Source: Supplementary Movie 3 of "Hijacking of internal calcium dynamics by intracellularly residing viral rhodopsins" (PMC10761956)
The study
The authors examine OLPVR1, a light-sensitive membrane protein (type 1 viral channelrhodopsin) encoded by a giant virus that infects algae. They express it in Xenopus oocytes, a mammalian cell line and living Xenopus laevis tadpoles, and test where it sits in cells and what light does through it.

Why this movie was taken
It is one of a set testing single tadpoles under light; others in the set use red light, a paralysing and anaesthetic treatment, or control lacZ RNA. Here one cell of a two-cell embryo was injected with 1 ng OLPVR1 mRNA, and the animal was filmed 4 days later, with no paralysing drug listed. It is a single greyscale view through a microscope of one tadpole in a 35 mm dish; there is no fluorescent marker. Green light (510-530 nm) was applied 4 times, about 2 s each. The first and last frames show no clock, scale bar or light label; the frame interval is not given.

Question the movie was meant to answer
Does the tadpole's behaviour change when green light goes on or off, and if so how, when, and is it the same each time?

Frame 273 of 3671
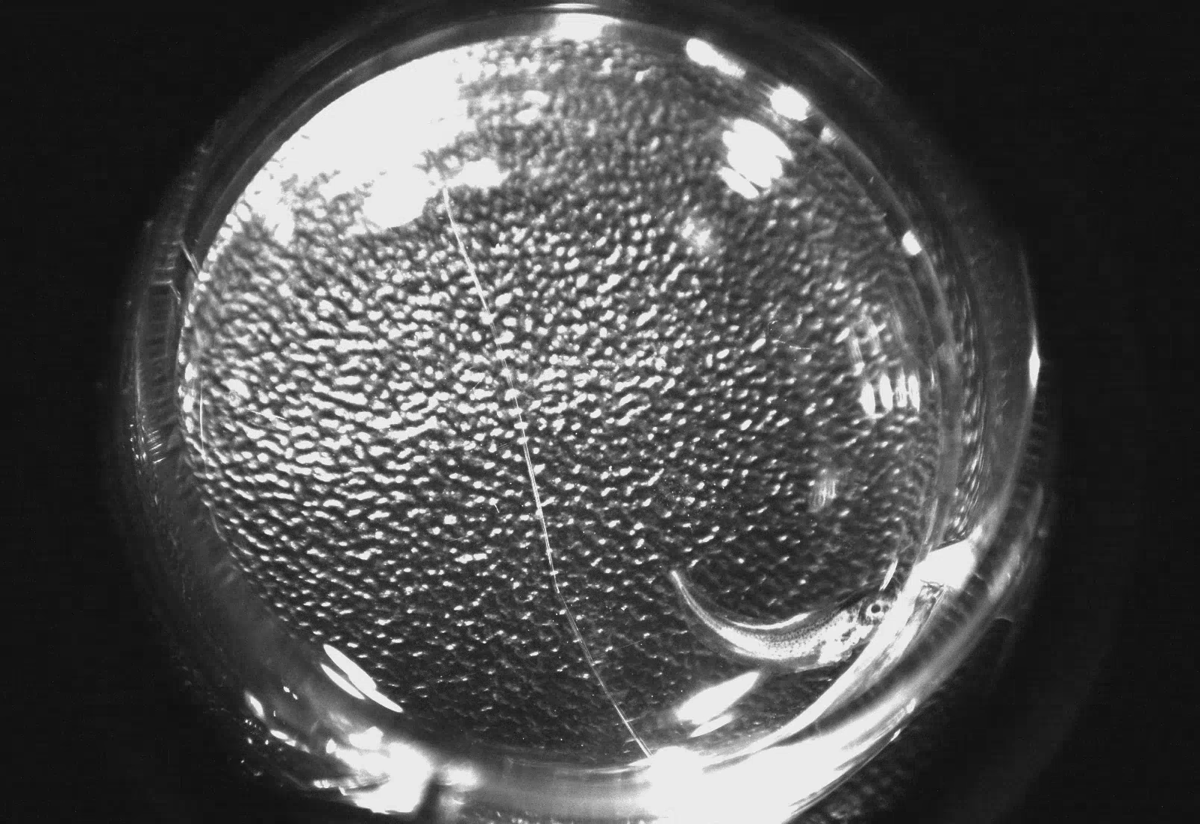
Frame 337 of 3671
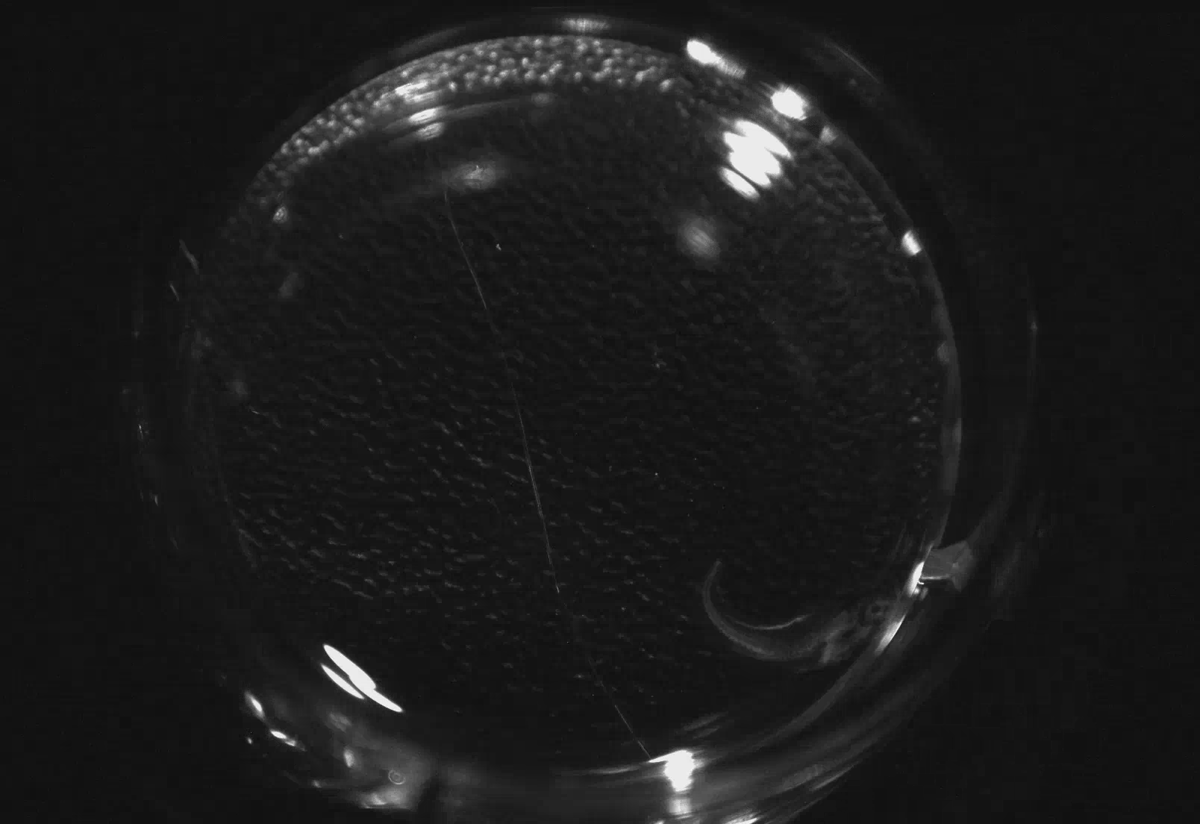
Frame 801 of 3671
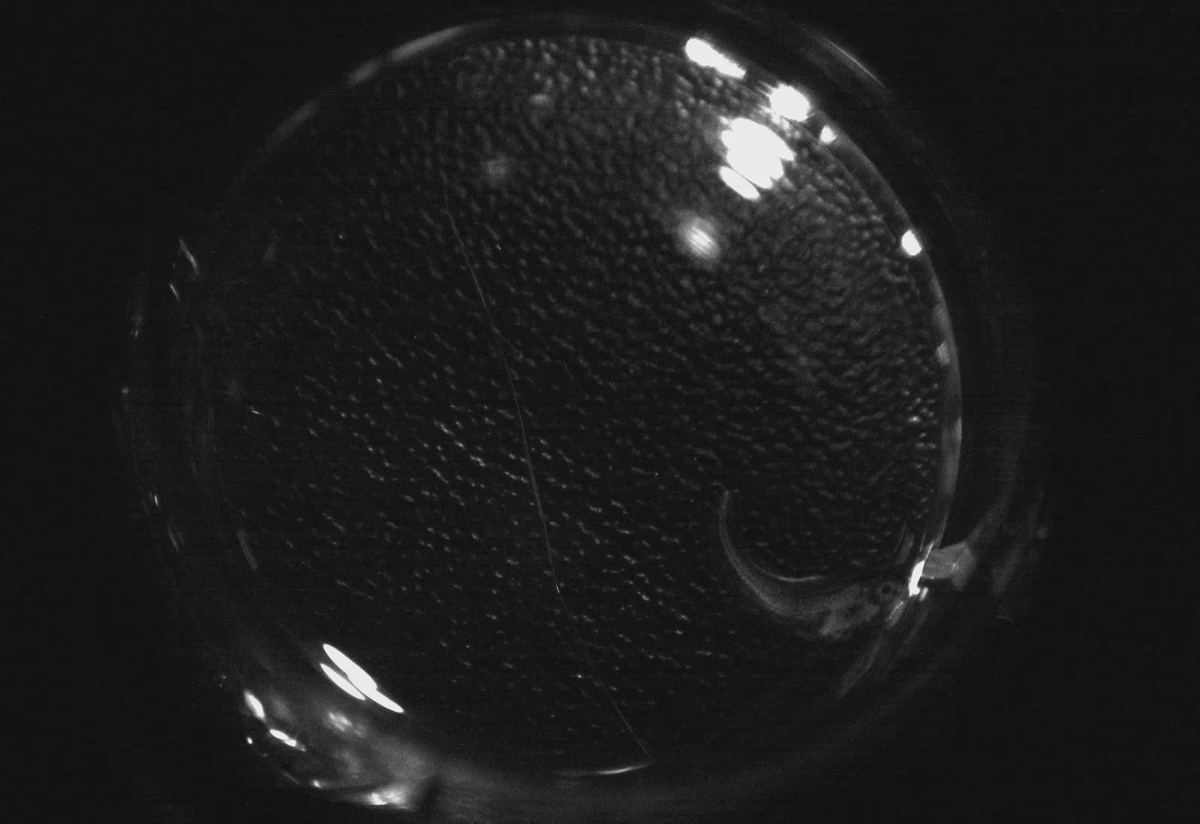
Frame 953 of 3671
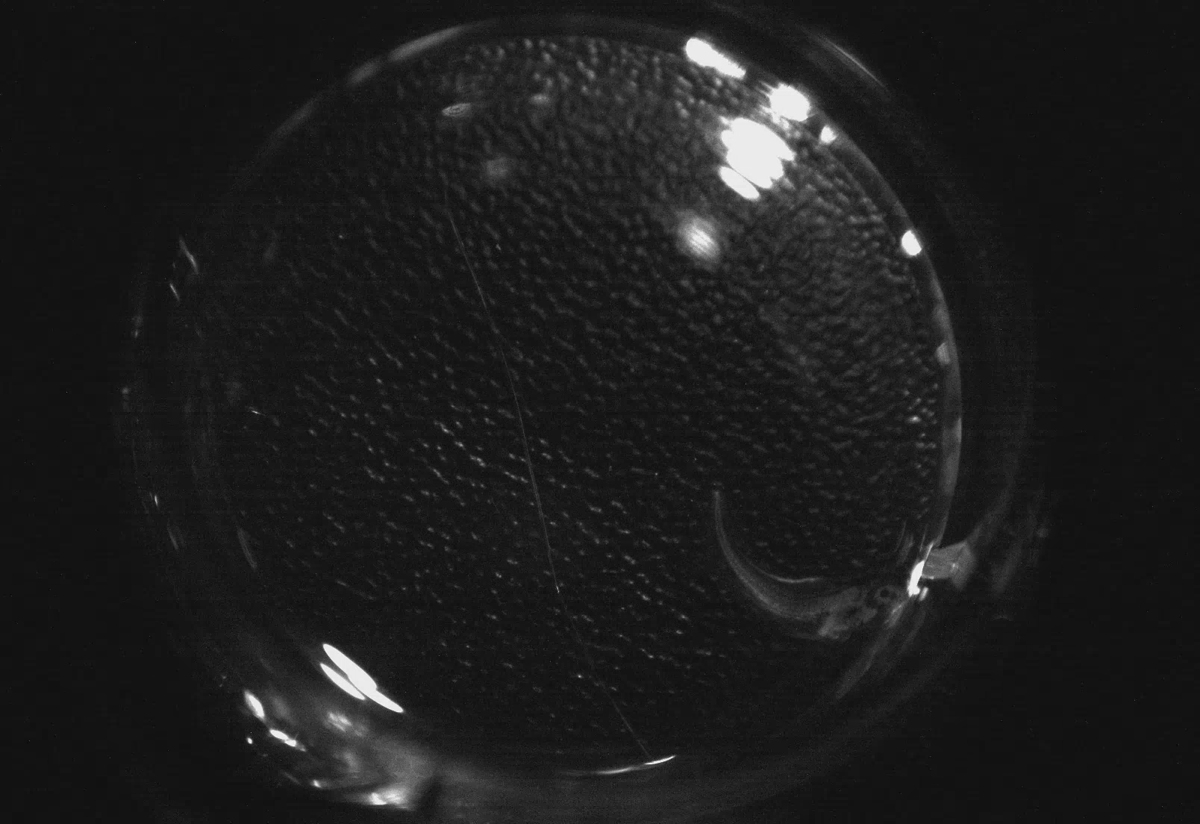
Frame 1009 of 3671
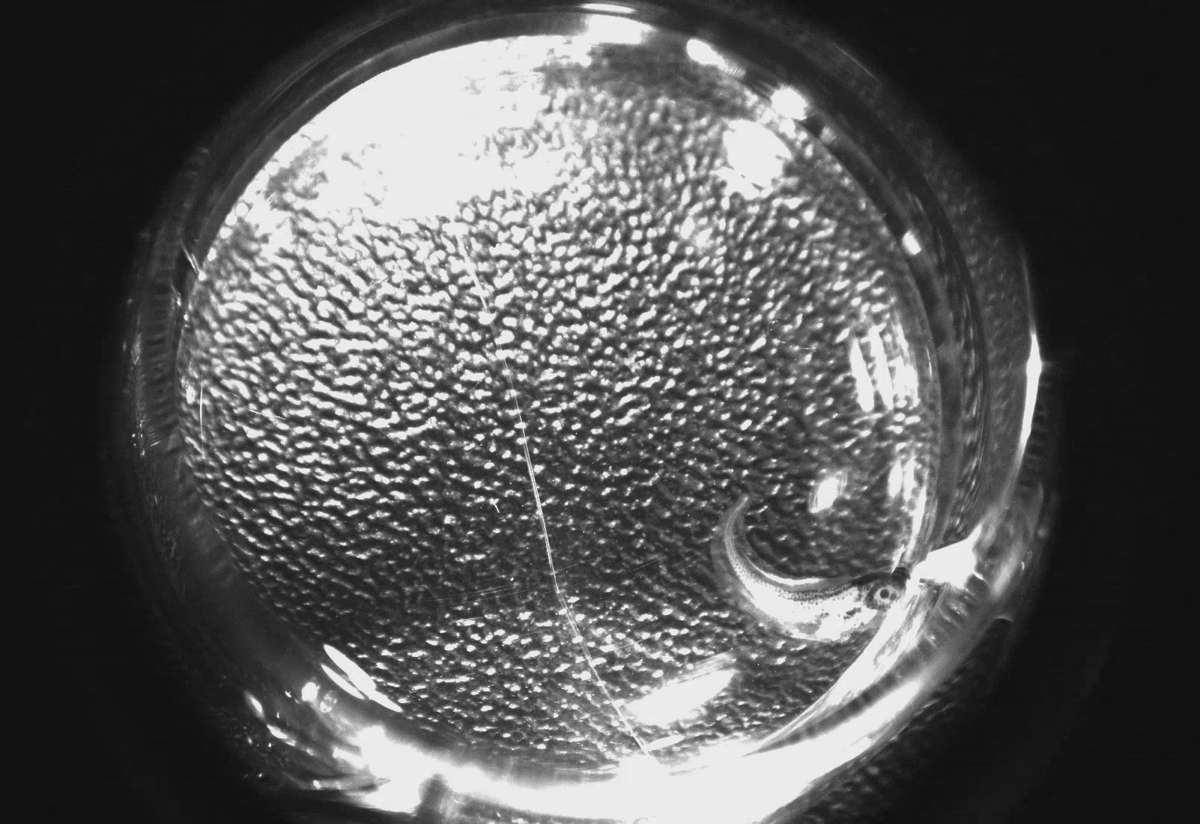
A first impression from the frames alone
Fast contractions may follow drops in light rather than light itself. Seen: several quick movements come after the beam weakens. In exposure 1 the light peaks near 260-267 and has eased by 273, and the tail first moves at 274-281. In exposure 3 the dish is clearly brighter at 1885 than at 1905, the frame of the snap. In exposure 4 it is brighter at 2722 than at 2761, and the twitch is near 2752. Deep hooking or jolts also follow light-off after exposures 1, 2 and 4. In exposure 2, the brightest and steadiest in the sampled frames, no snap was noted until the light fell. Established: hatchling Xenopus have a pineal response to dimming. Inference: light may set a slow bend while decrements trigger the fast twitches, through the pineal eye or through rebound of OLPVR1-driven cells. My earlier note dismissed light-off as the cause of the 2752 twitch by absolute brightness, but a dimming detector would respond to change. The match could be coincidence, because glare on the dish is a poor measure of light at the animal, and the delays differ.

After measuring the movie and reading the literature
Apparent dimming before tail twitches is largely camera adjustment
A tadpole's tail movements seemed to follow drops in light, but in one of three cases the drop was cleanly, and in a second mostly, the camera lowering its own sensitivity; the third drop was real but small, and jerks after lights-off are already noted in the paper.

What could not be tested comes first. Light at the animal was never measured, the frame rate is unknown, and no experiment here varies dimming under fixed camera exposure. The reader's own refuting test split: of two snaps, one (1905) has no real light drop before it and one (2752) has a small real one.

The movements are genuine. Trunk and tail snap into a deep curve at 1905 and 2752. Exposure 1 shows only a small bend at 274-288. After the torch is removed there is a clear jerk in 2 of 4 cases, at 379-386 and 2794-2808, with a slow hook after exposure 2 and a borderline movement after exposure 3.

Image brightness is a poor measure of light here because the camera adjusts its exposure. When the torch leaves, the room-lit dish appears at 0.42, 0.57, 0.49 and 0.77 of its earlier level, then recovers. In exposures 1 to 3 that loss roughly equals the fall of a patch inside the tail's curve (0.39-0.42, 0.65, 0.49). At 1898-1905 all five patches fall together and lamp reflections shrink: a clean camera step. At 267-274 the reflections also shrink, but patches fall unequally (0.54-0.82), so the beam moved a little too.

Several measurements count against a purely camera account. The 2745-2752 dip is real. A patch below the animal fell less than others in exposures 2 and 3, so the beam was not still. A real fall at 2633-2654 came with the start of a slow bend, though not a snap. Conversely, an uneven beam shift at 1135-1156 gave no visible snap, and chance coincidence is easy: 29-74% of lit samples lie near a fall of over 5%.

For light-off, Fig. 5d already names 'post-illumination body twitching', 18 of 40 illuminations of one animal. The pineal dimming response is established. No jerk followed four red light-offs or one lacZ green light-off, but red may be a weak pineal stimulus and the lacZ case is a single event. An OLPVR1-dependent off-response is possible; its cause is untested.

I conclude, at about 75%, that in this one animal the within-light dimming link is largely auto-exposure plus timing after onset. The light-off twitches are real but reported.

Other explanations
Within light. A. Dimming triggers snaps (pineal or OLPVR1 rebound): for, the real dip at 2745-2752 (1 of 2 snaps); against, no real drop at 1905, and beam shifts at 1135-1156 and 2633-2654 without snap. About 15%; unresolved remainder about 10%.
After light-off. B. Native pineal/eye reflex: for, dimming excites the hatchling pineal (PMC9810627); against, 0 of 4 red and 0 of 1 lacZ light-offs gave a jerk. These controls are weak: red may stimulate the pineal poorly and lacZ is one animal and one light-off; jerks at about 42 and 21-35 frames cannot be compared firmly with the published 70-110 ms because frame rate is unknown. About 25%.
C. OLPVR1-dependent off-response (rebound or relaxation): consistent with absence in lacZ and red, and with only flicking under tubocurarine plus MS-222; not directly tested. About 45%.
D. Spontaneous or handling-induced movement: only 2 of 4 light-offs have clear jerks; against, the quiet dark maximum is 0.42 versus 0.51 and 0.53. About 30%.

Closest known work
Nearest: PMC10761956 (source, opened): same post-illumination twitching; it does not propose dimming as trigger. Left as new: only the technical point that brightness in this movie is confounded by auto-exposure. PMC9810627 (opened): reviews dimming to pineal to swimming, 70-110 ms, citing Roberts 1978, Foster and Roberts 1982, Jamieson and Roberts 1999, 2000; native swimming, no viral rhodopsin. Not opened, abstract only: PMC9941856 (dark preference persists after pineal removal), PMC12369306 (optogenetic rebound in mouse cortex).

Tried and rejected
Dark-corner mean and noise as gain proxy: unreliable through compression. Soft room-light spot minus surround: swamped by torch texture. Saturated lamp-highlight area: correlates with gain 0.97-0.998 in dark frames, but torch light inflates it when lit (impossible values in exposures 2 and 4), so only abrupt steps in exposures 1 and 3 and torch-off end points were used. Decorrelation index catches both visible snaps but is raised by noise in the dark and by illumination shifts (0.21 at 1149 without a visible snap). In Movie 2 the tail tip drifts slightly over the whole movie, with no jerk. A derivative/tail-speed cross-correlation was not run: two or three events and a gain-confounded signal.

